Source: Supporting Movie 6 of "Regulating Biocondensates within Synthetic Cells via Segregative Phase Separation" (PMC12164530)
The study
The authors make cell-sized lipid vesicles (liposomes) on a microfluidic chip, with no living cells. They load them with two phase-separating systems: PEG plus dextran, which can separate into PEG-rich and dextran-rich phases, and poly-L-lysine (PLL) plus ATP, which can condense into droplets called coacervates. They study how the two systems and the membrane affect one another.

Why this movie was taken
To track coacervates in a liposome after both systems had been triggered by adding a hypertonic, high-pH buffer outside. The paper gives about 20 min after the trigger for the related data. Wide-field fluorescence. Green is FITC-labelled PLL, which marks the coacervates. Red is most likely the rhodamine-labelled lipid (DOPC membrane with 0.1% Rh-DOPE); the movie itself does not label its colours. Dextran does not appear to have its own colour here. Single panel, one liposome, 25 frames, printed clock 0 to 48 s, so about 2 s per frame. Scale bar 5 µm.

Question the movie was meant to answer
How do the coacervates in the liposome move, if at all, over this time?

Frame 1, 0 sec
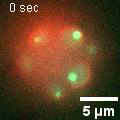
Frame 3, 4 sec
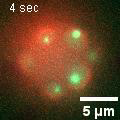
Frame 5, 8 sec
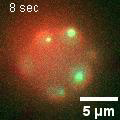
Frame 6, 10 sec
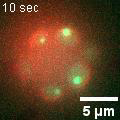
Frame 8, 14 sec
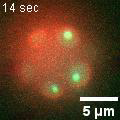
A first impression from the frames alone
The lower coacervate explores a region clearly smaller than its pocket, and always in the same half. Seen: over 48 s the droplet centre stays within about 1 µm in each direction. It keeps to the half of the pocket nearer the lumen and the small rim pocket, while the dim FITC-PLL part on the outer, upper side is never visited. Inference: a 1 µm droplet free inside a 3 µm pocket should spread over about 2 µm, so the pocket wall alone does not set the cage. The 2 s steps (0.3–0.45 µm) are already close to the long-time spread (about 0.45 µm). The droplet therefore nearly fills its cage within a frame or two, which argues against slow diffusion as the reason it stays put and corrects my earlier caution. Candidates are weak adsorption at the PEG–dextran interface or pocket neck, a gel-like or graded dextran phase, or a tether to membrane. Unseen depth, where the droplet may rest on the pocket floor, is the main alternative.

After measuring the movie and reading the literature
A trapped droplet stays in half its pocket
In one 48-second movie, one droplet stayed on one side of its pocket in all 25 frames, but simulated free and slow diffusion does the same in about a third of runs, and the paper already plots this restricted motion.

The test that would settle this, a longer three-dimensional track of the droplet relative to its pocket, cannot be run on a 25-frame wide-field movie. What follows concerns one droplet in one liposome.

The droplet is a bead of polylysine and ATP in a dextran-rich petal of a flower-shaped lipid vesicle. The reader saw that it keeps to one side and argued that neither the petal wall nor slow diffusion explains this.

The observation holds. The droplet covers 0.9 by 0.8 µm in a petal 2.7 µm across, averages 0.54 µm off centre, and is on one side in 25 of 25 frames. Two limits: it is in the lumen-facing half in only 21 of 25, and it reaches 0.95 µm from the centre, the projected edge of its accessible area. Drift and tracking error are too small to produce this.

The inference fails. Among simulated droplets free in such a pocket and matched to the 2-s step, 30–35% never cross to the other half and 19–24% sit as far off centre. The paper's diffusion coefficient, about 0.011 µm²/s, implies about 85 s to explore the pocket. Displacement takes 6–8 s to flatten and is higher again at 30 s.

Against my reading, the spread is small: 6.6–10% of matched runs are as tight, and under 1% jointly when diffusion is fixed. It is the tightest of four droplets, and allowing for that gives 24–35%. The one other well-tracked droplet roams its pocket.

If an extra restraint exists, budding into the petal membrane leads. The authors propose it, and two clear beads in the confocal stack both sit at petal edges by eye; my colour measure there was inconclusive. Interface attraction is weaker but not dismissed: in membrane-free domains, 17 of 18 droplets lie further out than free volume predicts, contrary to my first measurement. They also line up along one axis, as the stated flow might cause, and our droplet is not peripheral (0.63 of accessible radius). None of these causes is shown here.

The paper already draws this track (Fig. 4i), fits corralled diffusion (Fig. 4j) and maps the off-centre hot spot (Fig. 4d). Figs 1–3 and the supplement text add no contrary case. What is left as new is a comparison for one droplet, too weak to stand.

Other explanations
1. Coacervate bud attached to the petal membrane, floor or roof (about 20%). For: the authors say coacervates are restricted 'also by their budding behavior'; Movie 5 shows 2 clear beads, both at the outer edge of petals by eye; simulated sliding on the pocket surface gives the offset in 63–65% and no crossing in 52–57%. Against: it gives so small a spread in only 4–6%; no red bud rim is visible here; depth is unrecorded; my colour-overlap measure in Movie 5 was muddled by channel overlap and a lipid clump and did not settle whether beads lie outside the dextran.
2. Adsorption at the PEG–dextran interface or neck (about 10%). For: in membrane-free Movie 1, after allowing for droplet size, 17 of 18 domains exceed the free-volume median and 14 of 18 the flat-disc median (median 0.79). This went against my first reading, which used raw d/R of 0.62. Against: those offsets lie on one axis (axial R 0.91, p about 3e-7, 11 one way and 7 the other), which interface attraction alone does not predict and the stated external flow might; blur inflates the size correction. The main-movie droplet is not peripheral (0.63), and was outside the lumen half in 4/25 frames. 
3. Gel-like or graded dextran (about 5%). Against: the upper-right droplet roams. 
4. Tether (about 3%): no direct evidence. 
5. Drift, saturation or compression (about 2%): checks bound the first.

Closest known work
Nearest: PMC12164530 (source paper, opened). Same droplets and movie; corralled motion, bud restriction and the off-centre map are there. Left as new: only the per-petal comparison for 1 droplet, which is statistically weak. PMC6367680 (opened): cells in dextran-rich droplets choose interior or periphery with PEG/dextran ratio; static cells, no vesicle. PMC5468296 (opened): clay adsorbs at the PEG/dextran interface; no caged mobility. PMC9354246 (opened): coacervates wet or are engulfed by liposomes from outside; no dextran pockets. PMC6465328 (not opened, abstract): review of PEG/dextran vesicles.

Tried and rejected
Red-rim circle fit: unstable (radius SD 2.5 px), replaced by the green disc. Per-frame pocket centres: failed in frames 4–5. My first dismissal of rim preference in Movie 1 (raw d/R 0.62) was withdrawn: corrected for droplet size, positions are peripheral (0.79), but aligned on one axis. One of 19 Movie 1 domains was dropped for an unreliable fit. Movie 5 colour-overlap count did not settle bead position. Liposome drift rejected; step correlations between droplets reach 0.39, so some shared motion remains. My four-droplet MSD (0.17 at 2 s, about 0.9 late) is above the published 0.09 and 0.6; two dim droplets fade and track poorly.

